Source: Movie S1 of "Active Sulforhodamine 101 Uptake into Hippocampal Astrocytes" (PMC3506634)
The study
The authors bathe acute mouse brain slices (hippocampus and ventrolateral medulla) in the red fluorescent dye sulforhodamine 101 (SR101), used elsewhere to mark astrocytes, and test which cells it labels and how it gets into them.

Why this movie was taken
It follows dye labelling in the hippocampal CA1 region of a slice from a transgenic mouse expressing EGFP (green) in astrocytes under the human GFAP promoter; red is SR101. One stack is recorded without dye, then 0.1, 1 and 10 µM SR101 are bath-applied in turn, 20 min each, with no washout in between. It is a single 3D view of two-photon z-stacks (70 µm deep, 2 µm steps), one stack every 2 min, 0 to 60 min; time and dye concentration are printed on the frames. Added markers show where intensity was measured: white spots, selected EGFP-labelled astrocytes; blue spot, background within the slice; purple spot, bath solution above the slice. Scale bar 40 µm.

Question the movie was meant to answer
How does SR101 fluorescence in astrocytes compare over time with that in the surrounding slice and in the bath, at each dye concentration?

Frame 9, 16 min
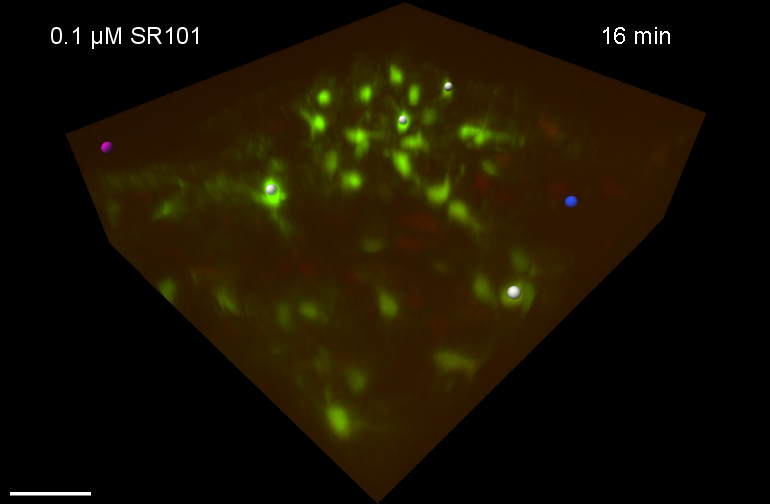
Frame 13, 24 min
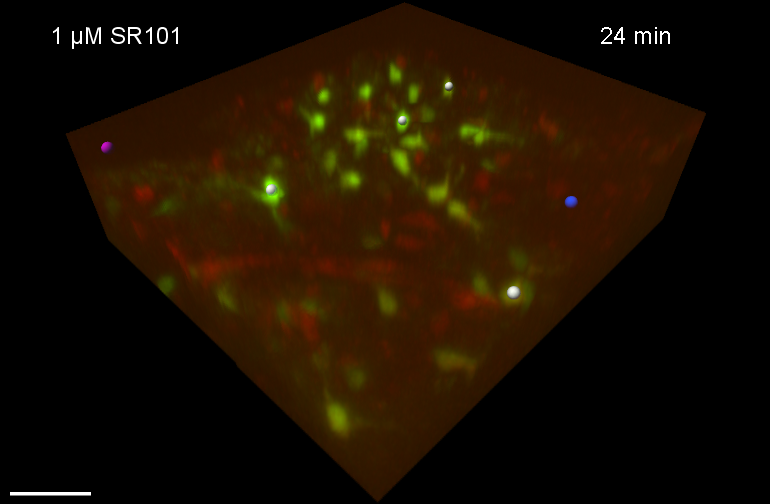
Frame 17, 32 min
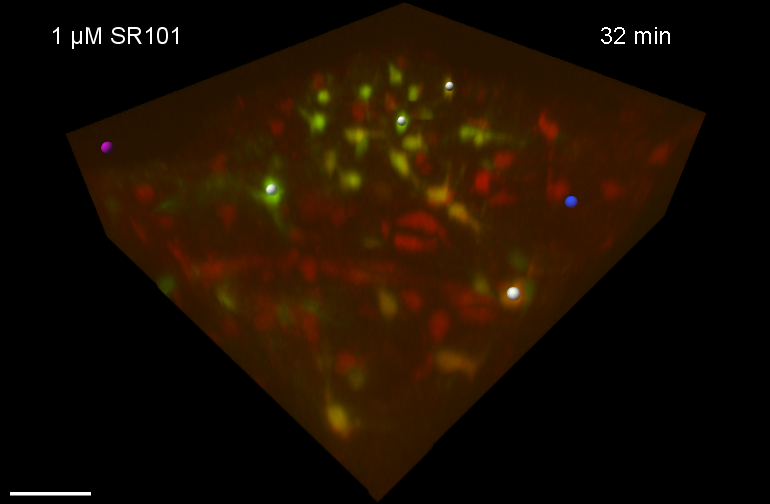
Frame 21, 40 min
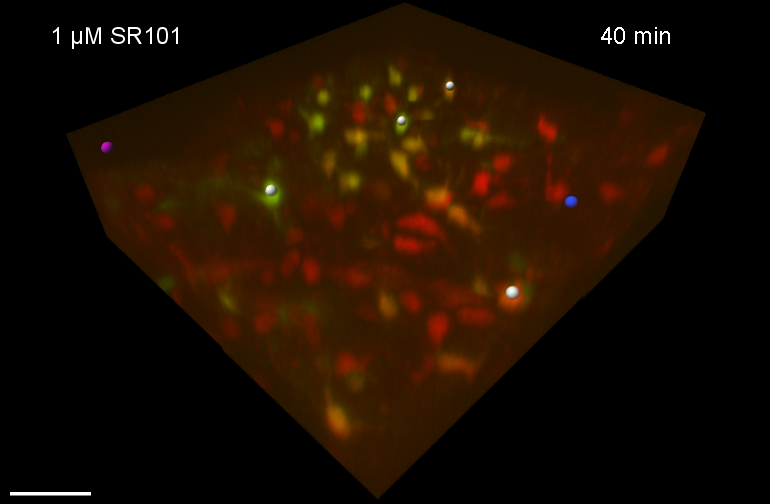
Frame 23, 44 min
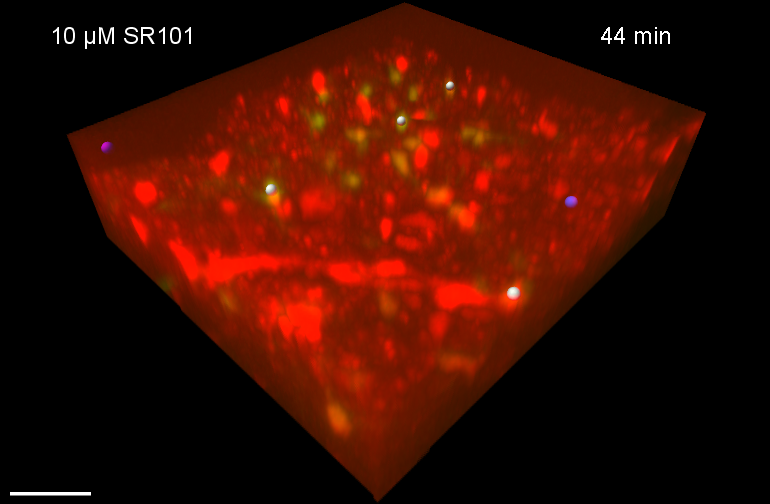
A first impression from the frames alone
Fast sites fade while 1 µM is maintained, as bodies beside the band gain dye. Frames: the band is broad and distinct at 24-30 min but only faintly diffuse by 38-40 min, while discrete bodies along it sharpen. A diffuse patch away from the band also weakens. Established knowledge: passive filling from a constant source should level off rather than overshoot. Inference: dye may move from a vessel wall or endfoot sheath into adjacent cells, be cleared, or be bleached in a pool that exchanges slowly. This is more specific than the levelling off described in the notes.

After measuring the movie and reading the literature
Vessel-like band mostly plateaus while surroundings brighten
In this one brain slice a vessel-like strip takes up red dye within about four minutes and then mostly holds its brightness, so it seems to fade chiefly because its surroundings brighten, although about a third of the fast-filling spots do dim by more than a tenth for reasons not tested.

When the bath is stepped from 0.1 to 1 µM SR101, a long vessel-like band, a deep cluster and a diffuse patch brighten within about four minutes. By 38-40 min the band is less distinct and bodies stand out along it. The first reader took this as dye leaving fast sites.

What counts against me comes first. Of 33 non-green fast-filling points, 10 dim by more than a tenth, 12 stay flat and 11 brighten. If surround is subtracted, 5 of 8 regions and 12 of 25 ridge samples fall. The tests that would name a cause (raw stacks, an unexposed area, washout, a gap-junction blocker) cannot be run.

The main part is contrast. It falls in 8 of 8 regions, yet bath-subtracted brightness holds or rises in all 8 (0.97-1.32). The red channel jitters with the bath, but frames 14 and 20 have equal bath readings: left band 89 to 88, middle 68 to 75, patch 64 to 70, cluster 73 to 72 and 92 to 86. Meanwhile unlabelled regions rise by about six units and some bodies more than double. The view behaves mostly like a maximum projection, so surround subtraction probably overstates loss, without excluding it.

Two band stretches dim by about 15-35% even when the ridge is followed. The band's upper edge moves 3-7 px after registration, and band templates shift more than green cells, though with poor matches. Movement therefore contributes; bleaching and clearance remain open.

Transfer to neighbours is not supported: 13 bodies near the band gain no more than 14 distant ones over the plateau (21.8 vs 33.2, p=0.22) and gained similarly at 0.1 µM. Near bodies did gain slightly more in the first minutes, and the sample is small.

I commit, at about 70%, to a fast compartment that plateaus beside slow accumulators. Plateau change anticorrelates with the 10 µM jump (rho=-0.61, n=149), which fits but does not prove this. That the band is a vessel is inferred.

The paper does not discuss the band; Fig. 5F plots rising astrocytes and slice background over a flat bath, and Fig. 4 a fast class in the medulla. Figs 1 and 11 show end points only. The nearest work reports vessel labelling without OATP1C1. This is one slice, and no other movie exists. The general fade is chiefly a contrast effect; dimming of about a third of fast points is seen, its cause untested.

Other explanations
1) Transfer from the band into neighbours, about 5%. Needed tests (gap-junction block, raw stack, single-cell source) cannot be run. For: bodies touch the band; early in the step (22-28 min) near bodies gain slightly more (20.9 vs 16.6), and one body next to a falling stretch gains 2.3-fold. Against: over the whole plateau 13 non-green bodies <25 px away gain no more than 14 at >45 px (21.8 vs 33.2, p=0.22; n small), gained similarly at 0.1 µM (4.8 vs 5.5), and the body at (311,271) was rising before 22 min.
2) Bleaching of a slowly exchanging pool, about 10%. Needed test (unexposed area) cannot be run. For: EGFP bleaches strongly (235->52); 10 of 33 points dim. Against: 23 of 33 do not; the band refills within 2-4 min at 10 µM.
3) Clearance or efflux at some sites, about 10%. Needed washout or inhibitor on this structure: not available. For: 10 of 33 dim while bath is steady.
4) Gain or laser fall, about 5%. For: jitter, and bath reads lower at frame 21. Against: equal-bath frames, rising bodies.
Motion (part of the best explanation) cannot be cleanly separated from 2 and 3 without the raw stack.

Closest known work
Nearest: PMC4286632 (opened in passages): SR101 still labels vessels without OATP1C1; a second transporter or nonspecific binding is proposed. Same: vessel-associated label separate from astrocyte uptake. Left as new: only a minute-scale rise-and-plateau of one vessel-like band, with dimming at 10 of 33 fast points, cause unknown.
PMC3506634 (source, passages and Figs 1, 4, 5, 11 opened): fast EGFP-negative cells in the VLM versus slow astrocytes; no vessel-like band discussed.
PMC5328990 (opened in passages): SR101 spreads by gap junctions from astrocytes to oligodendrocytes; not vessel to cell.
PMC3324425 (opened in passages): after intravenous sulforhodamine B, vessels then astrocytes, vessels empty by 90 min; there the source decays.

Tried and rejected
Raw fixed regions and difference maps suggested falls but mix in bath jitter and band displacement. Surround subtraction gives more falls (5 of 8 regions, 12 of 25 ridge samples); not adopted as primary because the view is mostly maximum-like, but it stands against a clean plateau. First motion script failed; its replacement matches the band poorly, so displacement is approximate. My first report called the falls a few exceptions: the class-wide count shows about a third. Overshoot at 10 µM is untestable because of saturation. Positive controls: bodies that more than double, EGFP loss, and the local falls.

